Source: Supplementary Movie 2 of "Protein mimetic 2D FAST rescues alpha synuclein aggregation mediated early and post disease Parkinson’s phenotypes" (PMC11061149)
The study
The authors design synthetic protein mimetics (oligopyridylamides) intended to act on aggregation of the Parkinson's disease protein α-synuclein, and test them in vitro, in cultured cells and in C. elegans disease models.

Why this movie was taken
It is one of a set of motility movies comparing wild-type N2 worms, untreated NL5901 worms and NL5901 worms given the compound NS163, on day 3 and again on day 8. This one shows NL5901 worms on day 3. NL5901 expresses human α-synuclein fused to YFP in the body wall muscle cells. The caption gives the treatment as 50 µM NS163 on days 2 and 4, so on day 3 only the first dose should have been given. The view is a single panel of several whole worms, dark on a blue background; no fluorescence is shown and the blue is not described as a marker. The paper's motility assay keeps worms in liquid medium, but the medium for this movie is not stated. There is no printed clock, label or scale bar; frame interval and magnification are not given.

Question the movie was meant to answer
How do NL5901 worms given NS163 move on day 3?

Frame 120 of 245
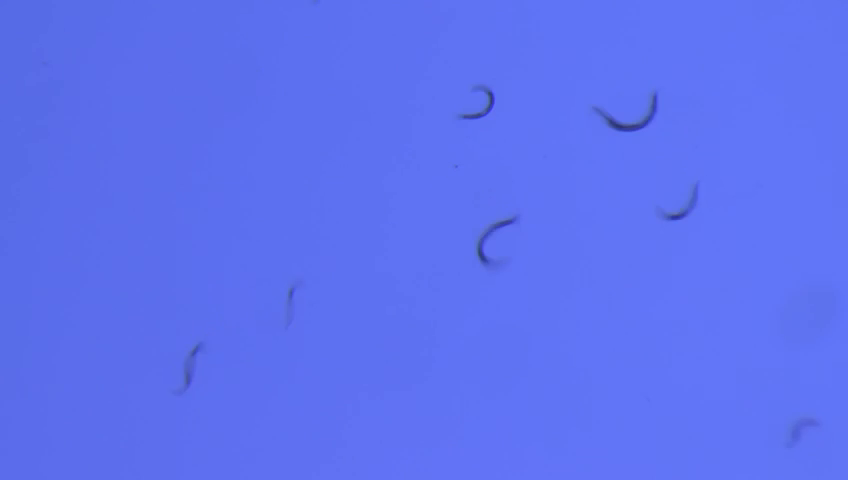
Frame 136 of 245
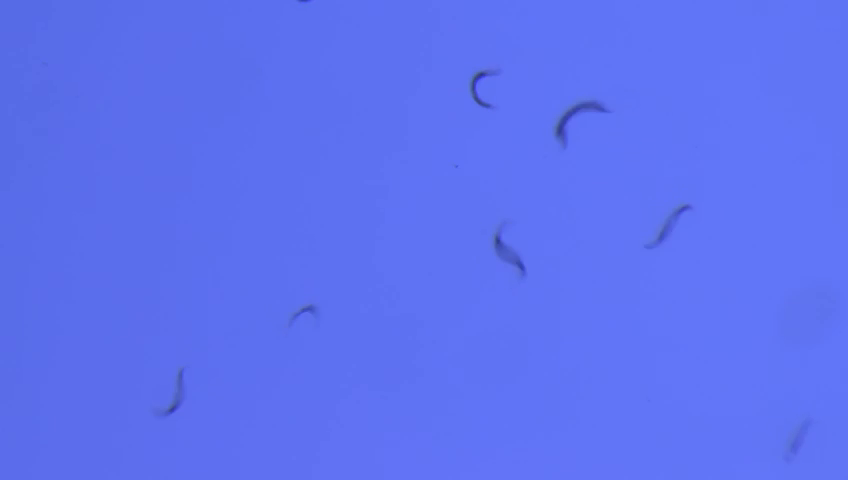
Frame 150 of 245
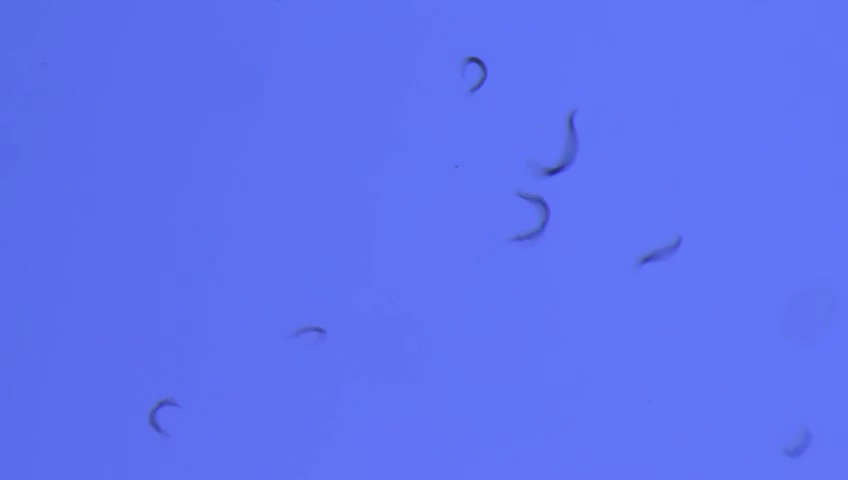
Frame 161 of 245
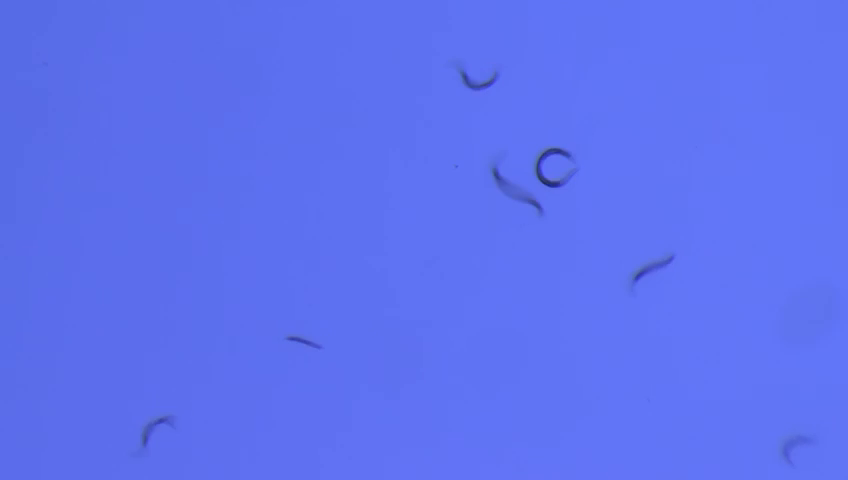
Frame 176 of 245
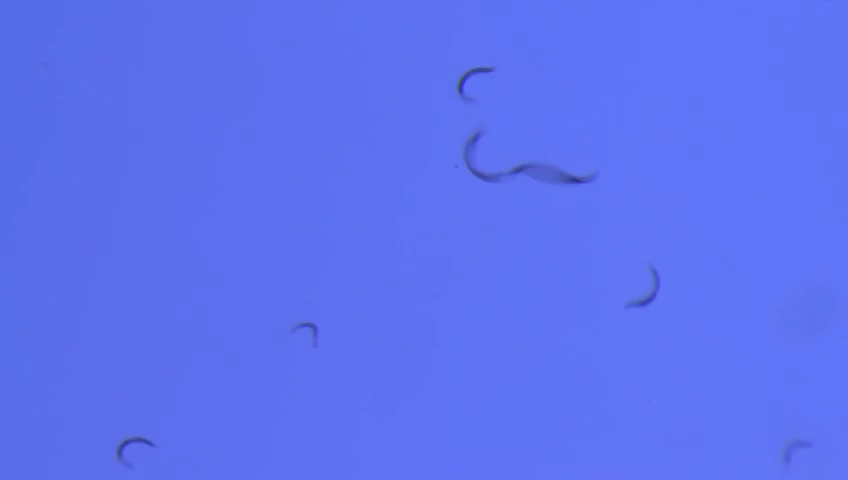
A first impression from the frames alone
Coils fall where a worm's path reverses, which favours turns over lapses in alternation. Seen: the lower worm of the upper-middle pair travels away from the upper worm before its coil. From about frame 140 it travels back toward the upper worm and passes it. The larger right-hand worm approaches the pair until about frame 168, then after its coil heads back out and leaves the field. The upper worm advances steadily for about 150 frames, stalls and slips slightly back during its run of coils, and advances again after the last one opens. Known: C. elegans reorients with deep omega-type bends. Inference: a failure of left-right alternation would not be expected to reverse the path so consistently, so the notes' open choice between turn and lapse now leans toward turns. Heads cannot be identified, so some reversals could be backward swimming.

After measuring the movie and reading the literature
Some swimming worms turn where they coil
Two of the three worms named by the first reader curl into a loop where their path swings round by about 120 degrees, the third coils while merely stalling, and coils also occur in untreated and healthy worms, so nothing here points beyond ordinary worm behaviour.

What cannot be shown comes first. To separate a forward turn from backward swimming one must know which end is the head. A test of end width before and after the coils came out at chance, so head identity is unresolved. Trigger and cause are also untested.

Worms in liquid swim by alternating left and right bends. The first reader saw three worms in this day-3 NL5901 + NS163 movie coil where their path reverses, and argued for turns over lapses in alternation.

Tracking supports the observation for two of the three. The lower worm of the upper-middle pair swims downward, loops at frames 125-131 and leaves up-right, a 121 degree change. The large right-hand worm swims down, loops at 170-171 and leaves up-right, 120 degrees, although its path was already curving. An unnamed worm turns 153 degrees across a coil at 50-53. Off coils, travelling worms change heading by a median 19 degrees, and 1.7% of overlapping windows reach 90. Across all eight measurable coils, six reach 90 degrees with 18-frame windows but only two with 12-frame windows, so the size depends on the window chosen.

The third named worm does not fit. Its progress falls from about 1.4-1.6 to 0.18 px per frame while it coils repeatedly. Its slip back is about 8 px, and its later advance about 15 px before it folds again. That is stalling.

For the two clear cases, frames show the leading end curling in and apparently emerging in the new direction. This makes omega- or delta-like turns the best reading, at about 65%, inferred rather than shown.

The general rule 'coil, therefore turn' is too wide. In wild-type N2 only one of four measurable coils reaches 90 degrees at the 18-frame window, and one is held and reopens with heading changed 28-43 degrees. In untreated NL5901, 11 of 16 do, but so do 26% of off-coil windows, because those worms barely travel. A coil is itself a prolonged one-sided bend, so turn and lapse are not exclusive. Nothing points to synuclein or NS163.

The paper measures infrared-beam activity; Fig. 6 and Supplementary Fig. 22 plot motility with no posture or path. Coils as reorientations in crawling worms (PMC5030097) and curling in swimming worms (PMC4102393) are known. Verdict: a real path change at a coil in two of three named worms, stalling in the third, ordinary C. elegans behaviour.

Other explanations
1. Backward swimming, coil incidental: about 15% for the two main worms. For: the head is unresolved and a check cannot exclude it. In a check the leading end is fainter in most frames in every segment tested, before and after, which is weakly consistent with the same end leading, but after the coils it is near chance (20 of 35 and 21 of 36 frames). Against: loop unwinding as seen in checks.
2. Lapse in alternation with chance or passive path change: about 15% for the two main worms, favoured for the stalled one. For: N2 coil 32-37 is held and reopens with heading changed only 28-43 deg; 3 of 4 measurable N2 coils stay below 90 deg at 18 frames. Against: 1.7% of off-coil windows reach 90 deg.
3. Contact between neighbours, about 5% overall: cannot be excluded for the large worm, within a few pixels of the lower-pair worm at 163-172; the lower-pair worm coils with no contact visible.
4. Artefact: loops are resolved in the main cases. One automatic coil at 196-201 is two overlapping worms and frames 180-192 show out-of-plane foreshortening.
5. Synuclein or NS163 effect: no support, since coils occur in N2 and untreated NL5901; not formally tested, one clip per condition.

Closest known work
PMC5030097 (opened; Broekmans 2016), nearest: self-overlapping coils in crawling N2 are omega and delta turns giving deep reorientation. Same: a coil at a path turn. Differs: agar, tracked posture, wild type.
PMC4102393 (opened; CeleST 2014): swimming worms can stop and curl into O or 6 shapes; curling rises with age and reverse swimming is scored. Same: coils while swimming, matching the stalled worm. Differs: passages read do not tie curls to path.
PMC7884385 (opened): spasm-like curling after bcat-1 knockdown as a Parkinson-model defect score; no path; not NL5901 in the passages read.
Srivastava 2009 on turning of swimming C. elegans: title seen in a reference list, not found by search, unread.
Left as new: only these individual examples in an NL5901 + NS163 clip.

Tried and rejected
Head identity by end width and darkness: width at chance, so the single-worm two-frame cue of a check was dropped as evidence. Raw tracks swapped two worms at about 186-212; corrected. Automatic coil at 196-201 rejected as overlap. No repeated frames; slightly larger steps every fifth frame in most movies suggest codec or resampling. Strain comparison of coil rate not drawn: short clips, one per condition, unknown frame interval. Heading test in untreated NL5901 is hard to read because worms barely travel. A check failed and was replaced by a check.

